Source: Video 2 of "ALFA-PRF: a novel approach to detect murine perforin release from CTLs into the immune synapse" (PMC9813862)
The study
The authors fuse a short ALFA tag to mouse perforin, a pore-forming protein that killer T cells keep in granules, and test whether a fluorescent anti-ALFA nanobody can be used to follow it in live cells.

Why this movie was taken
It is a control for nanobody uptake. Primary mouse CD8 T cells expressing Lifeact-mScarlet (red, actin) and ALFA-tagged wild-type perforin were incubated for 1 hour with anti-ALFA Atto 488 nanobody (green) without stimulation, washed extensively, then added to glass coated with anti-CD3/CD28, which activates T cells. The companion movie keeps nanobody in the medium. Live TIRF shows only the zone next to the glass. Single red/green overlay panel; one frame every 5 min, 0 to 45 min (printed clock, min:s), refocused by hand before each image. Scale bar 10 µm. The mouse strain is not stated for this movie.

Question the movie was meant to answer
In pre-incubated, washed cells, what happens to the red and green signals over time on the activating surface?

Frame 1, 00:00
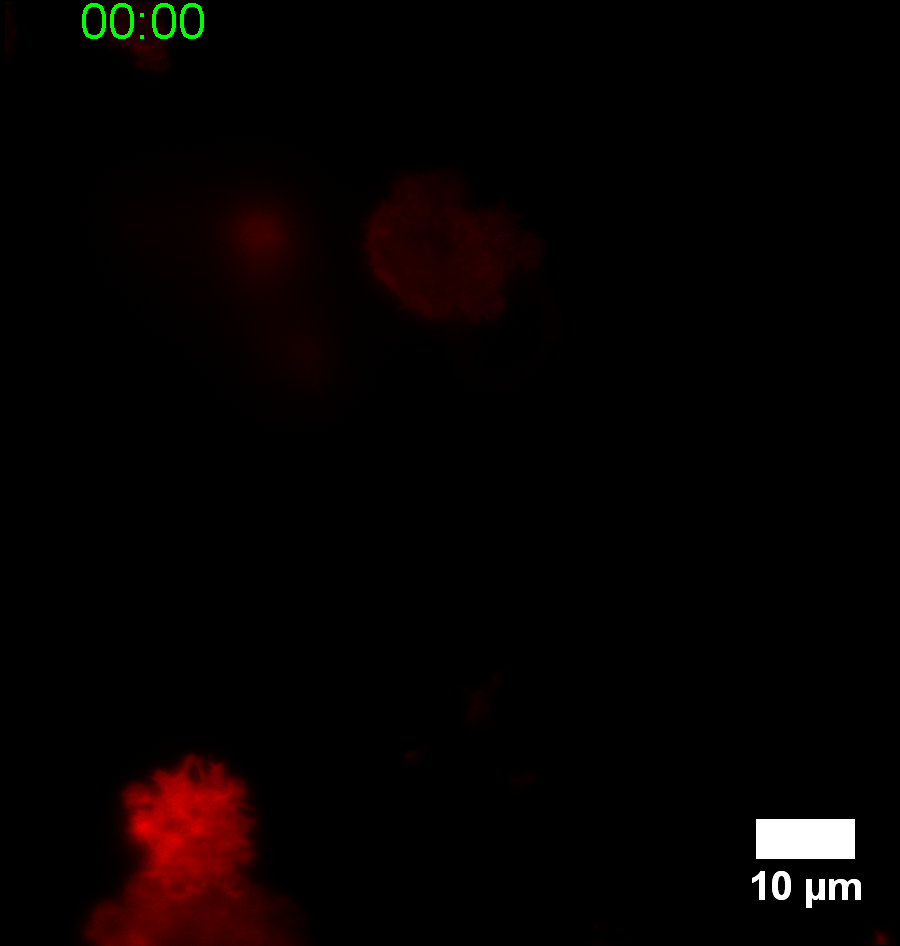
Killer T cells store perforin in acidic secretory granules. When the T cell receptor and CD28 are engaged, here by antibodies on the glass, the cell normally flattens, pushes actin outward into a spreading rim, and moves granules to the contact, where they fuse and release their contents. An ALFA tag on perforin is shielded inside an intact granule, so a nanobody outside the cell should reach it only after fusion, or if unstimulated cells take nanobody up by endocytosis and deliver it to granules. This control tests that second route: any preloaded nanobody near the contact should show up as granules arrive there.

At time zero, several cells already touch the activating surface, at different stages. One cell has a broad, lobed Lifeact footprint about 17 µm across with a slightly stronger edge on one side, suggesting early spreading. Another, far brighter and touching a dimmer neighbour, has a ruffled, finger-like actin margin; its brightness may reflect higher Lifeact expression or closer contact. A hazy neighbour of the broad cell lies probably mostly above the TIRF zone, still settling. No nanobody signal is discernible at any contact, which argues against much surface-bound nanobody there but cannot exclude internalised nanobody deeper in the cells.

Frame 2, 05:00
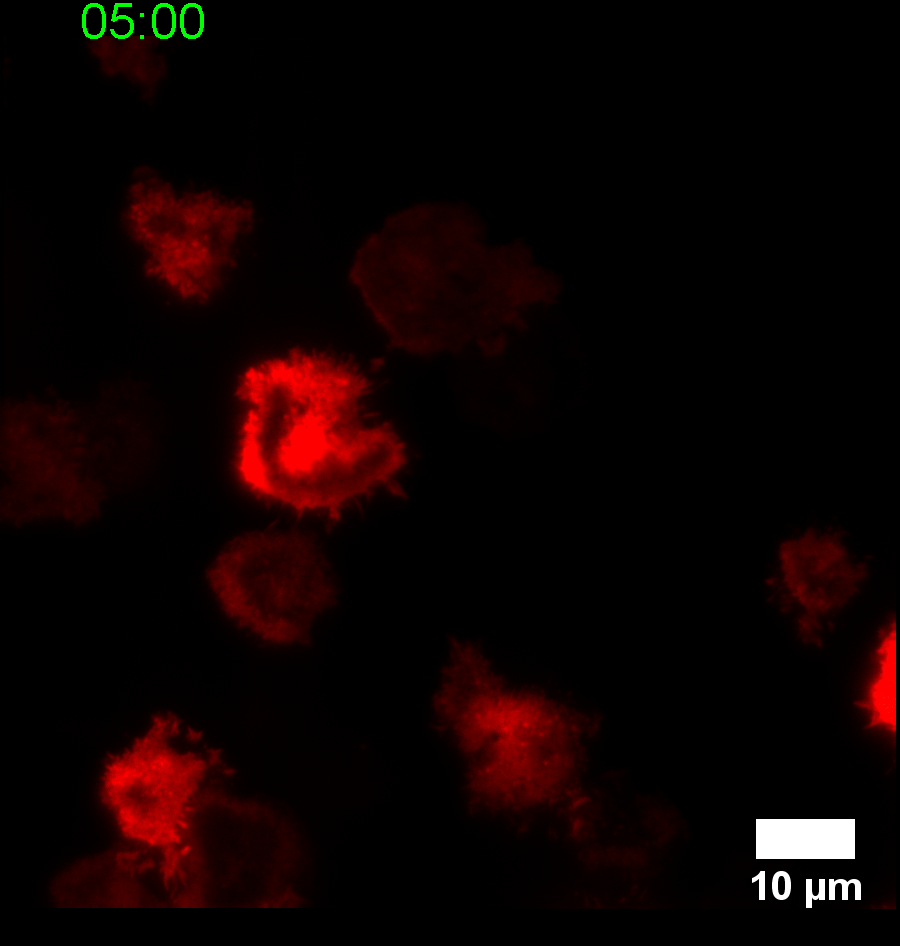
The T cells are now engaging the activating surface in numbers. Receptor signalling probably drives Arp2/3-dependent actin assembly at their margins, flattening them onto the glass. Several sharp Lifeact footprints have appeared within five minutes where there was only haze or nothing, and the earlier hazy neighbour has probably landed among them.

The brightest new cell, about 17 µm across, has a thick actin rim with short spikes, an actin-poor band inside it and a dense central patch. Its centre is therefore not cleared of actin, although the patch could partly be cell body pressed into the TIRF zone. A dimmer cell beside it has a stronger rim and weaker centre, closer to the actin clearing described at other killer-cell synapses. The original broad cell has widened by about 3 µm to about 21 µm, so it is still spreading.

No nanobody puncta are discernible at any contact. Very weak scattered signal lies only over the saturated Lifeact of one cell cut off by the field edge, so it is more likely bleed-through than granules. At this stage, spreading alone has not brought clearly detectable preloaded nanobody to the surface; granules may not have arrived yet.

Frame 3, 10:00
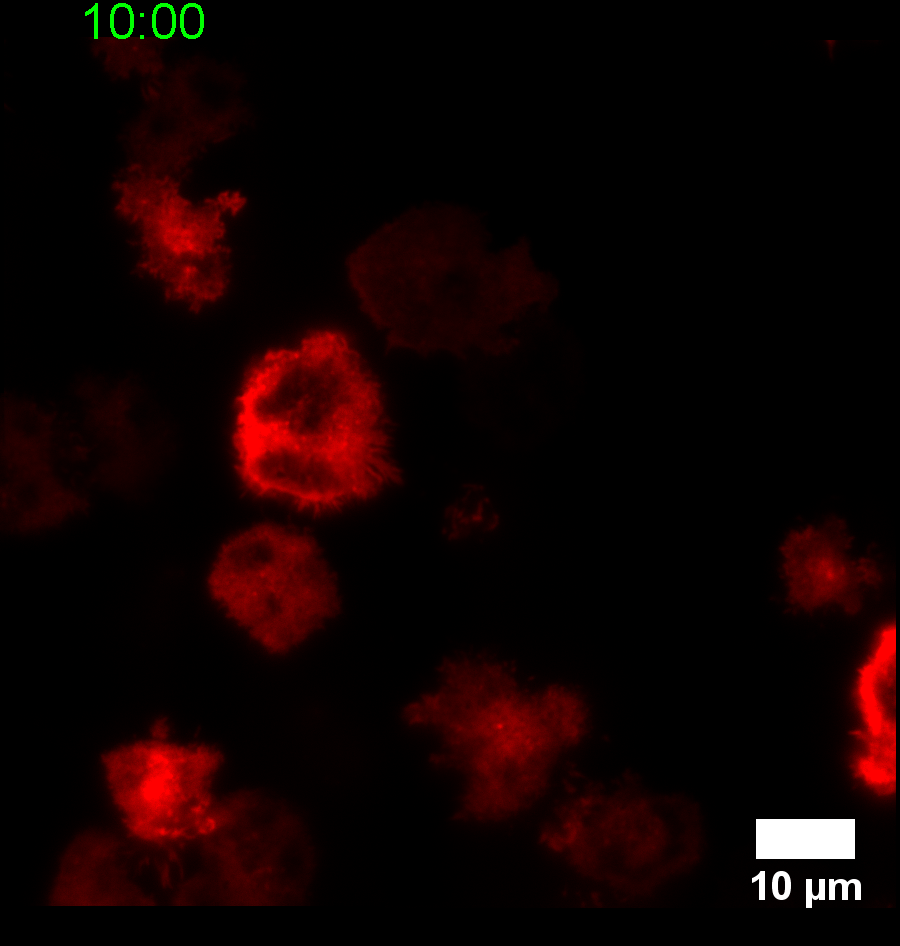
The brightest T cell is reorganising actin across its contact rather than simply enlarging it. Its dense central patch has dispersed, leaving two actin-poor areas divided by an actin bridge, and the notch in its margin has filled to give a rounder footprint about 16 by 18 µm. Local actin disassembly and inward flow probably open these areas while assembly maintains the spiky rim. In other killer cells, such thinning gives granules access to the membrane; here it shows only that access is possible.

Clearing is neither synchronous nor stable. The dimmer cell below has lost its ring-like pattern and now has fairly even Lifeact with small gaps, whereas the cell cut off by the field edge now shows a rim around a darker interior. Several others remain ragged, with actin-rich centres, and the original broad cell has stopped widening. New faint contacts show that cells are still landing.

No nanobody signal is discernible, even in the actin-poor areas, so preloaded nanobody remains undetected at the contacts.

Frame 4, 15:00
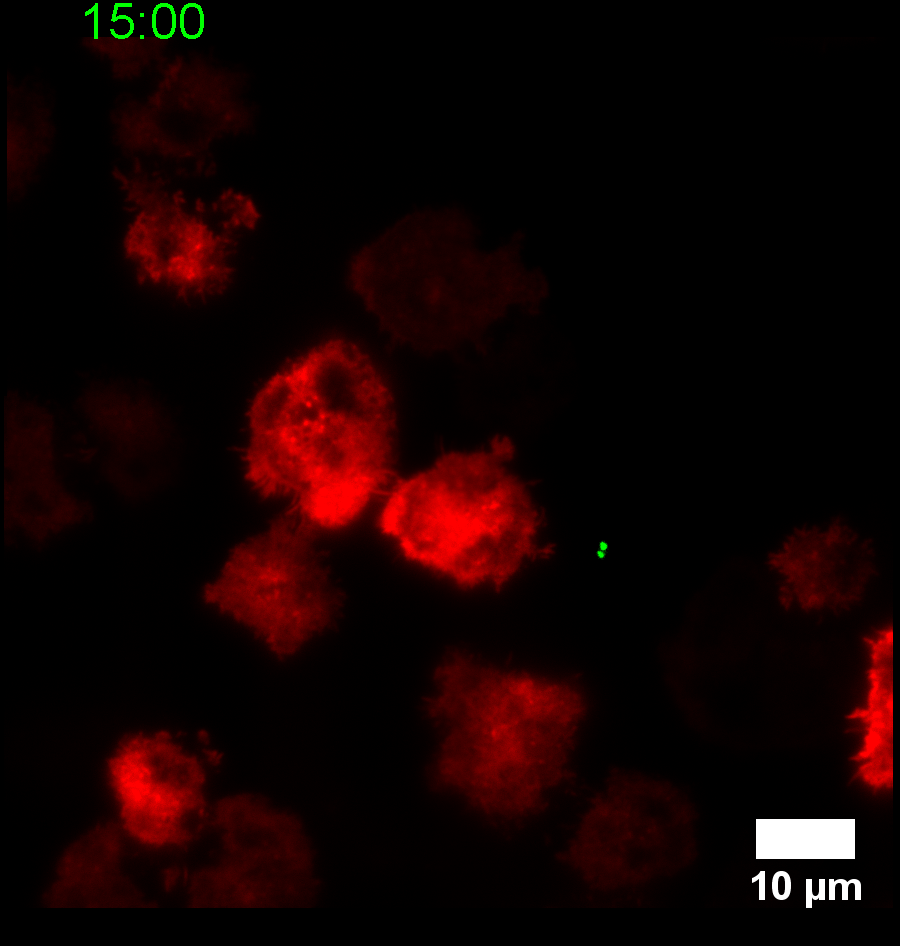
The T cells are still landing and remodelling actin. The small, lacy contact beside the brightest cell has probably become a full footprint about 16 µm wide, from first touch to spread within five minutes. It has an actin-rich centre, and fine actin-containing processes bridge the gap to its neighbour. Farther out, a very dim but broad cell, about 20 µm across, has newly spread beside the cell cut off by the field edge. Retraction has also begun: the cell above and left of the brightest one has lost most of its upper lobe, leaving actin-containing strands and a separate fragment. The brightest cell has lost its thick rim and actin bridge; it now has patchy gaps, small actin puncta and a dense lobe at its lower edge, perhaps a protrusion or part of another cell. The cell below it has filled its gaps, and the edge-cut cell has lost its dark interior, so clearing is reversible here.

Nanobody puncta appear for the first time, as two adjoining spots each a little under 1 µm. They lie about 5 µm outside the new cell and about 10 µm from the very dim one, with no visible Lifeact footprint around them. Nanobody aggregate or cell debris stuck to the glass is the likeliest explanation, though a granule in a cell with too little Lifeact to see is possible. The visible contacts remain without detectable nanobody.

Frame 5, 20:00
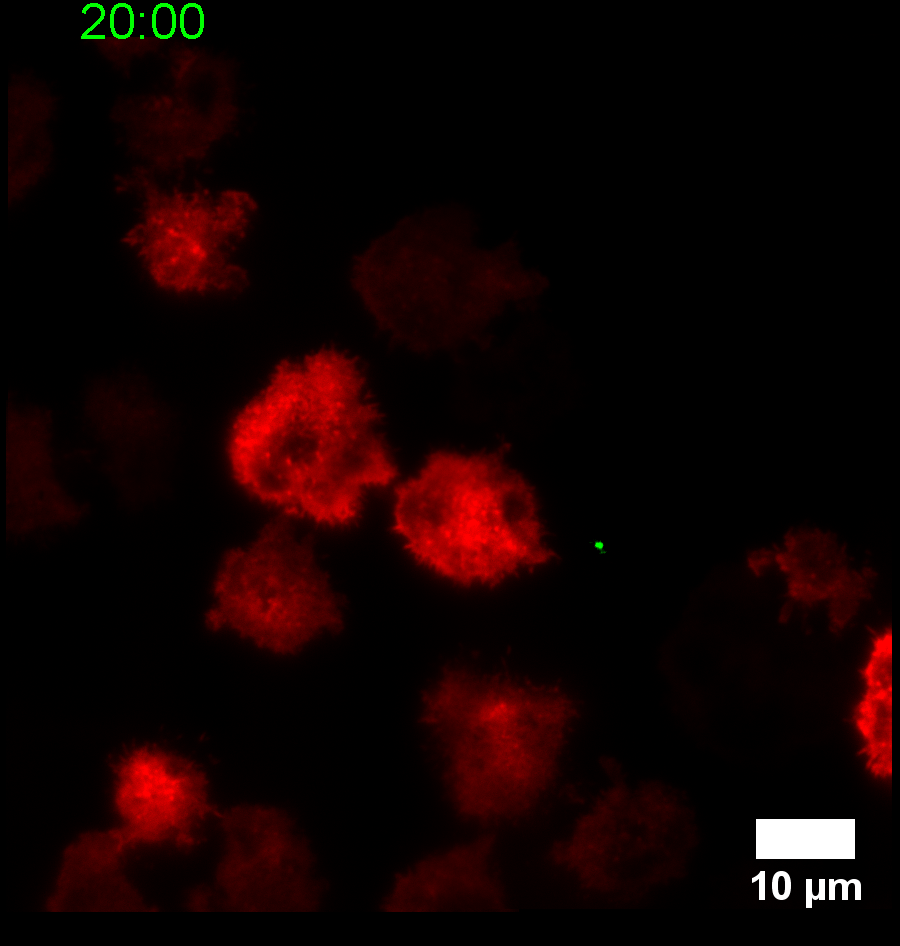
The T cells have mostly finished spreading and are now rearranging actin within their contacts. The brightest cell keeps a footprint of about 17 µm, but its left margin has advanced by nearly 2 µm while its upper right margin has become notched, so protrusion and retraction roughly balance. Its dense lower lobe has dispersed, and its scattered gaps have given way to a main actin-poor area off-centre, with a thick actin band beside it. The recently landed neighbour has lost its dense left edge and opened pockets on both sides of an actin-rich centre, while the edge-cut cell has regained a darker interior. Local actin turnover probably drives these shifts. Another cell has newly appeared at the lower field edge.

Nanobody is still undetected at every Lifeact contact, including these thinned areas. The isolated pair has dwindled to one main spot with a faint remnant, in nearly the same place. That persistence favours stuck material; partial detachment, bleaching or refocusing could explain the loss, so it is not evidence of granule fusion.

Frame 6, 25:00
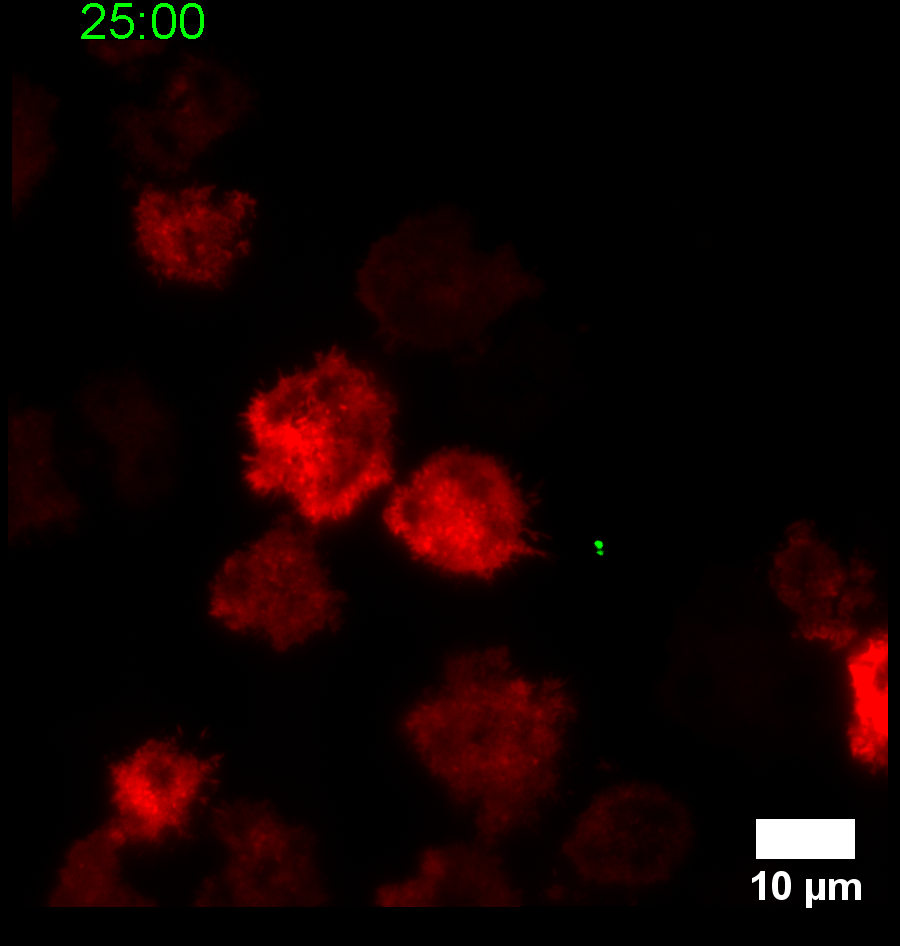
The T cells keep turning over actin within established contacts, and some footprints now shift sideways rather than grow. The brightest cell has withdrawn its left margin by about 1.5 µm and filled its upper right notch. Dense actin now occupies much of its former off-centre clearing, while thinner areas lie at its right and upper left. Its neighbour has closed its right-hand pocket and pulled that margin back by about 2 µm, leaving thin actin strands that are probably retraction fibres still stuck to the antibody-coated glass. Adhesion is probably being released on one side as protrusion continues elsewhere. The small lower-left cell's dense centre has thinned, whereas the edge-cut cell has largely refilled its darker interior.

Nanobody remains undetected at every Lifeact contact. The isolated material is again two clear spots in the same place, so bleaching or permanent detachment no longer explains the earlier dimming well; refocusing is likelier. Its fixed position further supports debris or aggregate stuck to the glass.

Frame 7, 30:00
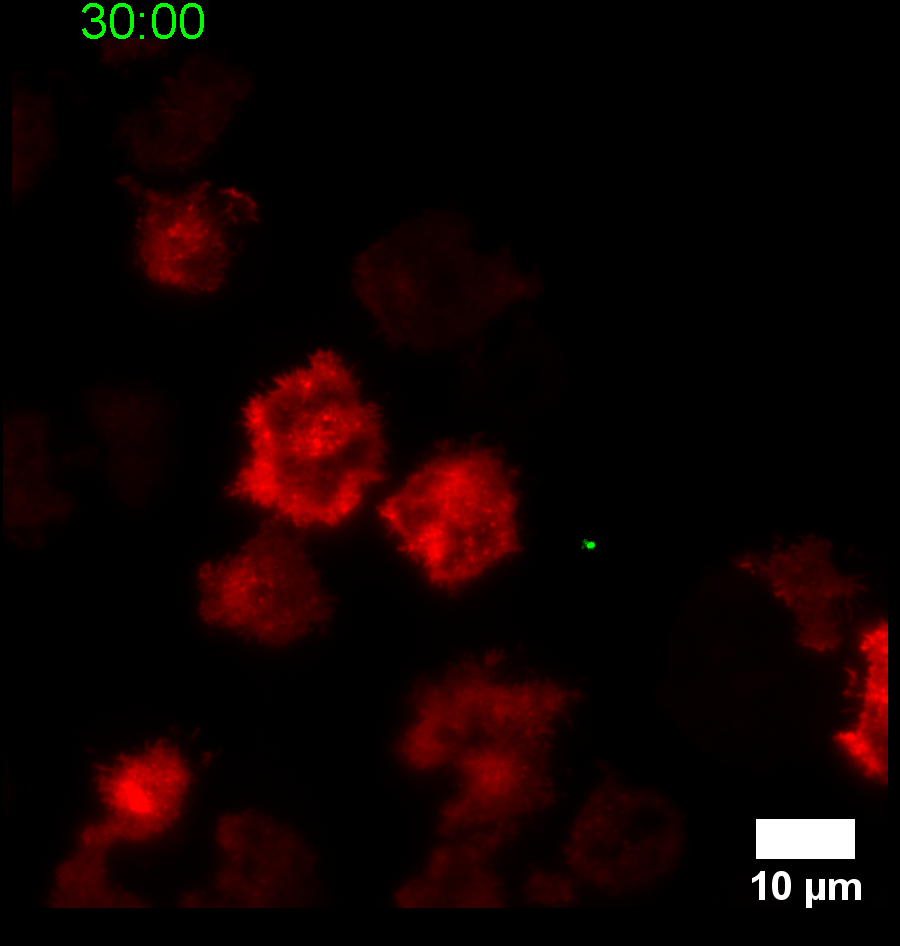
The T cells have moved further from spreading toward partial retraction, while actin turnover continues inside their contacts. The clearest case is the cell above and left of the brightest one, whose main body has narrowed from about 12 to 9 µm and left curled, actin-containing strands where its upper right margin was. A large lower cell has opened a deep notch in one side, and the edge-cut cell has pulled in part of its margin while extending a lower lobe. Actomyosin contraction combined with local loss of adhesion probably drives this. The brightest cell now has a dense rim, a curved actin-poor zone and an actin-rich centre, whereas the small lower-left cell has refilled its thin centre.

Nanobody remains undetected at every Lifeact contact, even beneath these thinned zones. The isolated material has shifted by just under 1 µm, no more than some nearby footprints, so field drift may explain the move. Its weaker part has also swung to another side of the brighter one, which drift cannot do; loosely tethered debris therefore fits better than a rigidly fixed particle.

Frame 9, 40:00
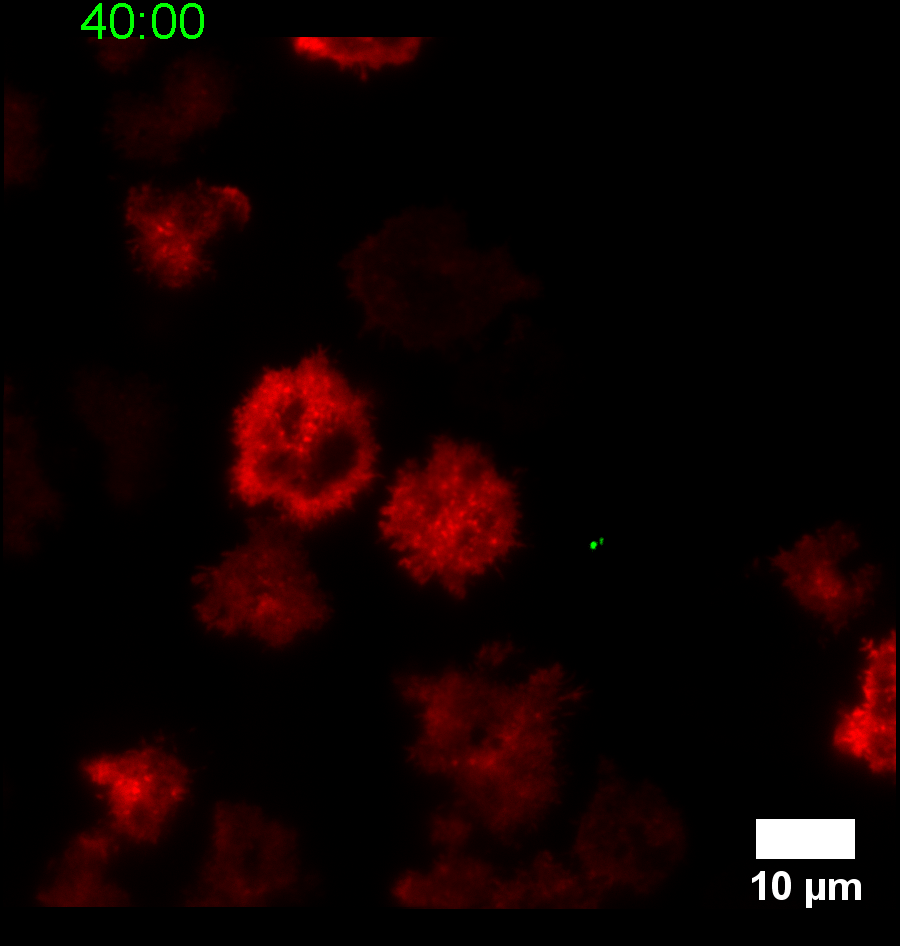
Most T cells have kept their contacts and continue to remodel actin, with some of the earlier retraction now reversed. The image stamped 35:00 exactly repeats 30:00, so these changes fall in a window of up to ten minutes and cannot be ordered within it. The brightest cell has resolved its curved actin-poor zone into separate clearings, the largest roughly 4 by 6 µm and off-centre, divided by punctate actin bridges and enclosed by a broad rim. Local disassembly probably outpaces assembly there, giving its sharpest clearing so far. Its neighbour has instead become evenly punctate, without a large opening. The upper-left cell has a curved actin margin where curled strands lay, probably renewed protrusion, and the large lower cell has filled its notch and opened small central gaps. Another bright cell now appears at the upper field edge.

Not every contact lasted: the very dim, broad cell beside the edge-cut cell has almost vanished, although another dim cell kept its signal. It has probably detached or lifted out of the TIRF zone.

Nanobody remains undetected at all Lifeact contacts, including the clearest openings, so actin cover alone is unlikely to explain its absence; too little uptake is one possibility. The isolated spots have separated and reoriented but stayed near their earlier site, consistent with loosely tethered debris.

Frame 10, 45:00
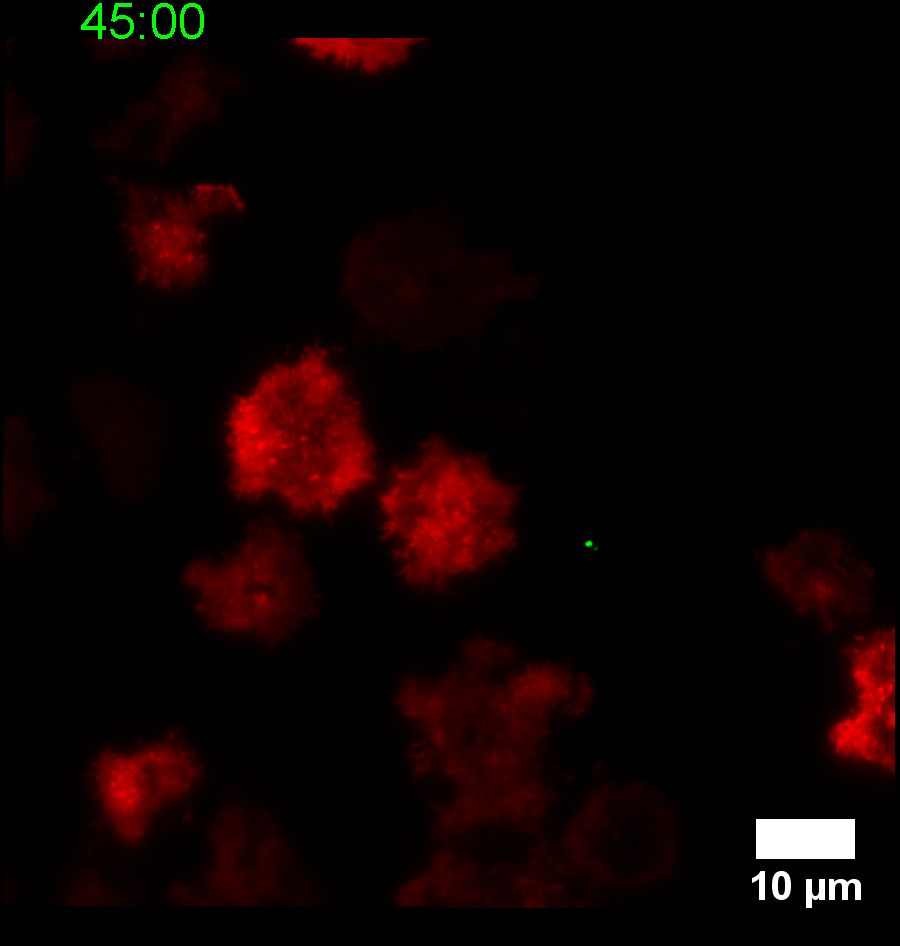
Most T cells end the movie still attached and still turning over actin, and even the sharpest clearing has proved temporary. The brightest cell has refilled its openings with thinner, punctate actin and lost its enclosing ring, while its outline has barely changed; renewed local assembly probably closed them. The dimmer cell below has instead opened a gap about 2 µm wide beside a dense actin spot, and a faint lower cell now shows a rim around a darker interior. The small lower-left cell has shifted its footprint sideways by about 1.5 µm, advancing one margin while withdrawing the other.

Nanobody remains undetected at every Lifeact contact after 45 min. This argues against substantial preloading of granules that reach the surface. Without a release marker, and with images five minutes or more apart whose display shows no nanobody background at all, brief or weak fusion events could be missed. The isolated material persists near its earlier site, its small displacement matching field drift and its weaker part now faint, and still looks like debris.

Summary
Killer T cells that bind anti-CD3/CD28 on glass flatten by assembling actin at their margins. They normally bring perforin granules to this contact for release, and nanobody preloaded into granules should become visible as they arrive. At 00:00 only a few cells touched the surface. Many had landed by 05:00 and more by 15:00, with footprints from about 12 to 21 µm. From 10:00 the brightest cell thinned actin inside a thick rim, then repeatedly opened, moved and closed these clearings; the sharpest, at 40:00, had filled by 45:00. Other cells cleared actin at different times or hardly at all. Some margins withdrew and left strands, first at 15:00 and more widely by 25:00-30:00, and part of this was later reversed. Most contacts persisted, but a very dim, broad cell that spread by 15:00 had almost left the TIRF zone by 40:00. The rest ended in continuing actin turnover, probably balanced between protrusion and contraction. No nanobody puncta were detected at a Lifeact contact. The only clear nanobody signal, from 15:00, was small spots outside any visible footprint, probably debris or aggregate.

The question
Lifeact contacts appear, spread and then remodel (00:00-20:00), with partial retraction and recovery afterwards (25:00-45:00). The 35:00 image repeats 30:00, so nothing is known about that time point. Nanobody stays undetected at every visible contact, even beneath thinned actin (10:00, 30:00, 40:00); the off-cell spots from 15:00 are the exception in the field. In the companion movie with nanobody in the medium, puncta appear inside contacts from 05:00, so the method can show signal there. In the empty-vector control, a similar bright spot lies off the cells throughout, so such spots need no tagged perforin. The movie answers clearly what the signals do, but only partly whether unstimulated cells take up nanobody. It argues against substantial preloading of granules that reach the contact. TIRF cannot see deeper nanobody, no marker shows that granules arrived or fused here, and weak signal may lie below the display range.

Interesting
1. Actin clearings are off-centre, sometimes multiple, and reversible (10:00, 20:00, 40:00, closed at 45:00). In killer T cells, actin recovery is reported to end granule secretion (reviewed in PMC7890359), so granule access may come here in local, repeated windows. The dynamics are clear; the function is a guess. Image Lifeact with a granule marker and a pH-sensitive fusion reporter every few seconds.

2. The dim, broad cell keeps nearly the same outline from 10:00 but still rearranges its interior actin, whereas the brightest cell changes both. Other dim cells reshape strongly, and one leaves, so Lifeact level alone does not predict stability. Firmer adhesion or a different activation state could explain the broad cell; with so few cells, confidence is low. Compare calcium signalling, integrin adhesion and outline change across sorted Lifeact levels.

3. The upper-left cell loses and regains actin at the same upper right corner: a separate fragment at 15:00, filled by 20:00, curled strands at 30:00, an actin margin again at 40:00 and 45:00. Strands still attached to the antibody coating might guide renewed spreading. The repeated retraction is fairly certain; guidance is speculative. Image faster with a membrane dye, and compare free with surface-anchored antibodies or mild myosin II inhibition.

